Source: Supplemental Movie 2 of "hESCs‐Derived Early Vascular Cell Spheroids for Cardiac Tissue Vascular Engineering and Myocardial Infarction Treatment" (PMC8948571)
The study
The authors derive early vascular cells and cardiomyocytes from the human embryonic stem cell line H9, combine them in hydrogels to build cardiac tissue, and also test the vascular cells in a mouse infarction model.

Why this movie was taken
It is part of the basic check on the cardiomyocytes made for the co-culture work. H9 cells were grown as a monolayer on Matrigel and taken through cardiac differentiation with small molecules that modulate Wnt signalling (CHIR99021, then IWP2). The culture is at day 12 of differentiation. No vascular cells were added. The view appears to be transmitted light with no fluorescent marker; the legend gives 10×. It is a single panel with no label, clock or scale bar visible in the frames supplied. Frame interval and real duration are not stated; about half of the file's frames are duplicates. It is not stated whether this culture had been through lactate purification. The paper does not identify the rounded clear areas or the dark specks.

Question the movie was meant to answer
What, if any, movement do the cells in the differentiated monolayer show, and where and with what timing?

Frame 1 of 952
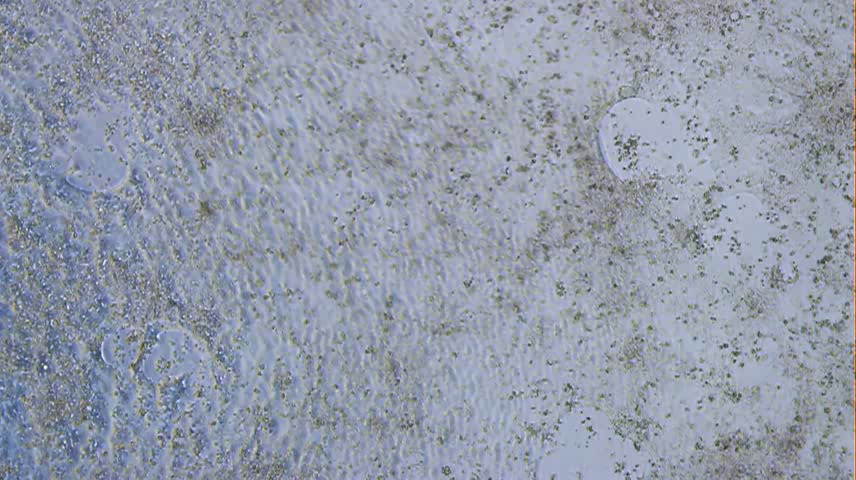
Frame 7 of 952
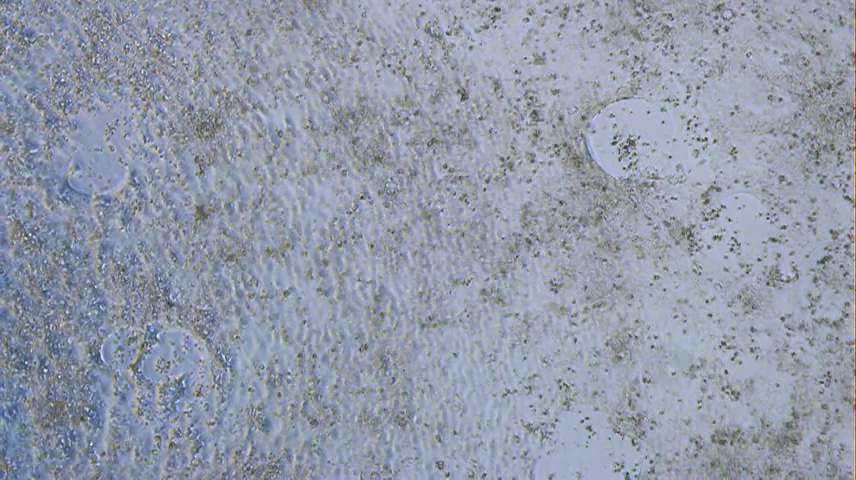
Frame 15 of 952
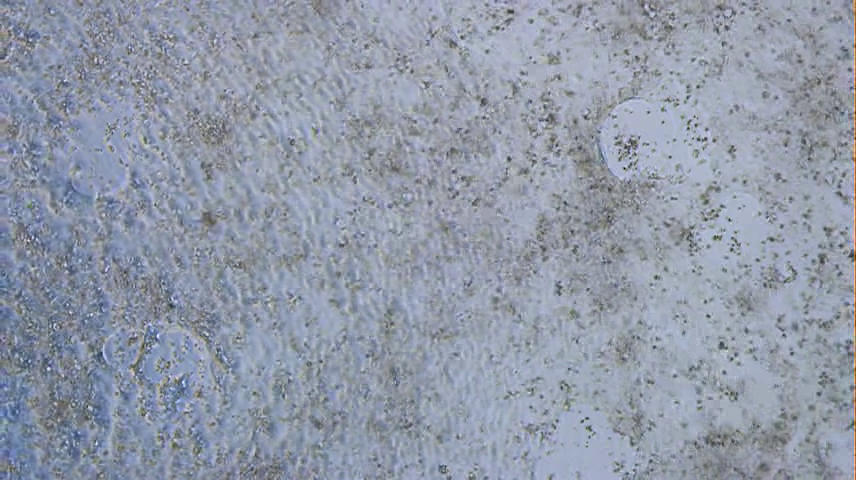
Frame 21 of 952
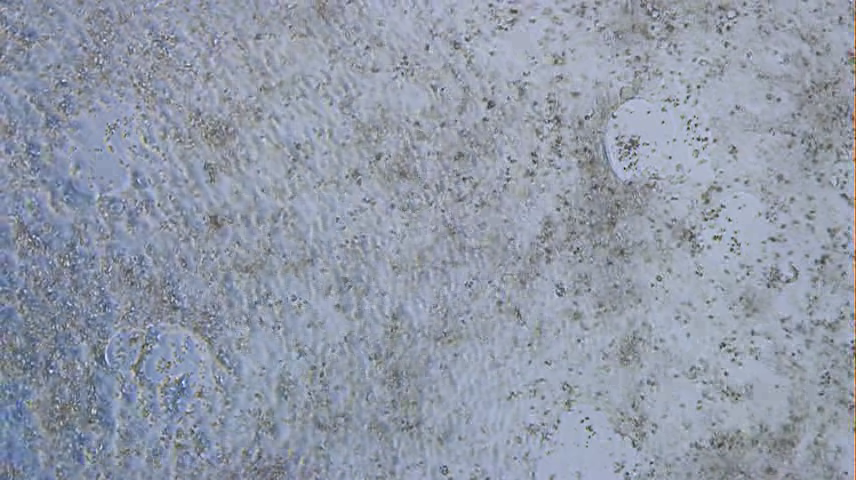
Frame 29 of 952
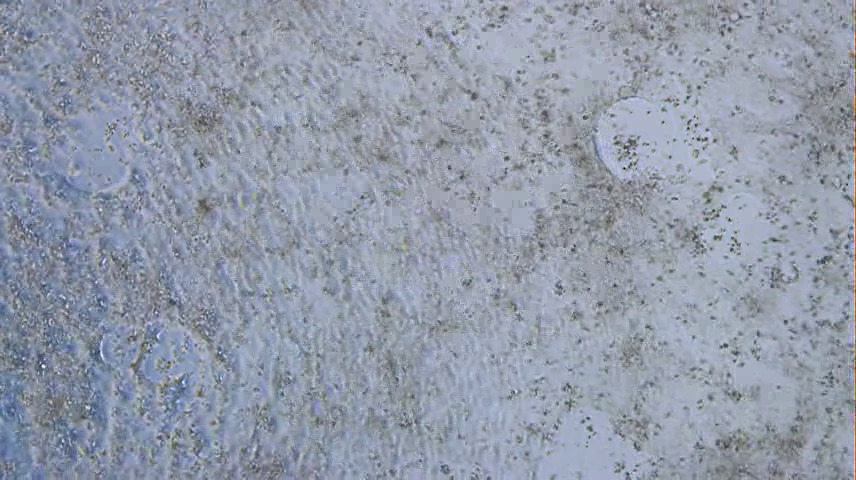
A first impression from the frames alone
The beat takes about a third of its cycle to cross one field, which looks slow for well-coupled conduction. The notes put the middle's peak about four file frames before the margin's, and the far corners' peak about six after it. That is roughly ten frames of a 28-29 frame cycle, and as a fraction it needs no knowledge of the real frame rate. A purely passive far corner should be pulled inward with the main stroke, yet it moves in while the margin returns. Possible causes are delayed activation through weakly coupled or non-muscle cells, a detour around the gap, excitation triggered by stretch, or a viscous mechanical echo. In well-coupled cardiomyocyte sheets, activation usually crosses a field this small in a minor part of the beat. The delay may therefore mark poor coupling at day 12, but without a scale or time base no velocity can be stated.

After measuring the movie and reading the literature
Heart-cell sheet appears to contract as slow wave
In one film of a day-12 sheet of human stem-cell-derived heart muscle, each of 32 beats measured starts at the upper left, and areas on the far side shorten about a third to two-fifths of a beat later instead of together with it.

What could not be tested comes first. This is one field in one movie, without voltage, calcium, scale or clock, so conduction and coupling are inferred.

The reader was right that the sheet does not beat all at once. Muscle drags its neighbours, so where tissue moves says little about when it contracts. I therefore measured local shortening on 32 beats. In all 32 it comes first at the upper left, 0.14-0.18 of a cycle later in the middle, 0.32-0.39 later at the lower right and 0.38-0.42 later beyond the upper gap. The corners do move in while the gap margin returns.

Is this a wave of contraction or an echo? The echo is serious. When I made a synthetic sheet move entirely in phase, tissue that was only stretched and sprang back looked 0.25-0.31 of a cycle late. In the real sheet 3 of 7 later patches, the gap margin, the lower middle and the far right edge, do not clearly shorten below their pre-beat area, so I no longer count their lags as active, including the largest, 0.465. Two facts still argue against an echo everywhere. The middle is late where the echo predicts no delay. And 3 far patches, beyond the gap and at the lower right, shorten to 6-15% below pre-beat area on the averaged beat and lengthen again before the next; passive tissue should only return to rest. Block matching shows the same in two pairs over two beats. One of these patches has a lag barely above the false one. I infer active late contraction, at about 80%.

The four patches that shorten below pre-beat area give 1,200-1,700 px per cycle. With a guessed field width this is about 2 mm per beat, a few mm/s at 60-120 beats a minute. Published hESC sheets conduct at 35 mm/s on day 18, a slow hiPSC chip at 14 mm/s, older sheets near 200 mm/s. Slow waves in young sheets are known in kind; the low speed rests on guesses of scale and clock.

Against a simple fixed conduction time, lags grow slightly as the beat slows. Uneven excitation-contraction delay, stretch-triggered firing and re-entry remain open. Poor coupling is plausible, since cultures before selection held 62.7% cTnT-positive cells, but this dish's purity is not stated. A rat patch filmed for calcium shows near-simultaneous rises in most blocks, in a different tissue. The paper uses the movie only to show beating. What stands is a beat-locked sequence of contraction across one field; its cause is untested.

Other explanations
1) Mechanical echo or viscous lag of a near-simultaneous contraction, about 18%. For: 3 of 7 later patches are mainly stretched and recoil, and an in-phase sheet gives false lags of 0.25-0.31. Against: the middle lags 0.158 where the echo predicts -0.014; three far patches shorten 6-15% below pre-beat area, then lengthen before the next beat; more than one mode is needed.
2) Fast excitation with regionally different excitation-contraction delay, about 10%. For: a published hiPSC sheet has varied intervals. Against: smooth order over a third of a cycle or more. Untested.
3) Stretch-triggered excitation, about 8%. Far patches are stretched 3-8% before they shorten, but stretch is expected ahead of any contraction wave. Untested.
4) Re-entry or a wave circulating from outside, about 7%. For: lags in kept frames rise by about 2-6% (first five to last five beats) as the period rises about 4%; the trend is significant in 4 of 5 patches. Against: the radial source in the field.
5) Detour round the gap: not a main cause, since the map shows no step behind the gap and the middle is already late; the lower-right patches do not lie behind it.
6) Camera artefact, about 2%: no duplicates and a fixed order over many frames.

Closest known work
All by passages, not whole papers. PMC5339708, nearest by cell type: hESC-CM monolayer on electrodes, focal source with circular spread, 35 mm/s at day 18, up to 120 mm/s at day 28. Same: young hESC sheet, stable focal source, slow when immature. Differs: electrical, older, about tenfold faster than my rough estimate.
PMC7511828, nearest by method: motion vectors plus field potentials in hiPSC-CM sheets; contraction waves, various excitation-contraction intervals, paced conduction 0.19-0.23 m/s at 44-66 days. Differs: older, fast, electrically mapped.
PMC13628578: hiPSC-CM chip with a travelling voltage wave at 1.4 cm/s, others above 10 cm/s. Same: slow wave over about 1.5 mm. Differs: voltage, chip.
PMC10487143: review; nothing matching in the passages read.
Left as new: only an instance at day 12 with a contraction delay of a third of a cycle or more across one field, and a possible few-mm/s speed that is not established.

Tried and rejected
One fixed period for folding: the period drifts, so beats were realigned singly. Displacement peaks as timing: neighbours drag each other, so local strain was used. Gap margin, lower middle and far edge as activation times: withdrawn, since recoil may explain them. First-harmonic phase: contaminated by stretch. Lag against period: rising lags are mildly against a fixed delay, not decisive. S6 and S4 as motion controls: unusable. Eight searches, judged by titles and openings, showed no report of a few-mm/s contraction wave in day-12 hESC sheets; this is not proof of absence.

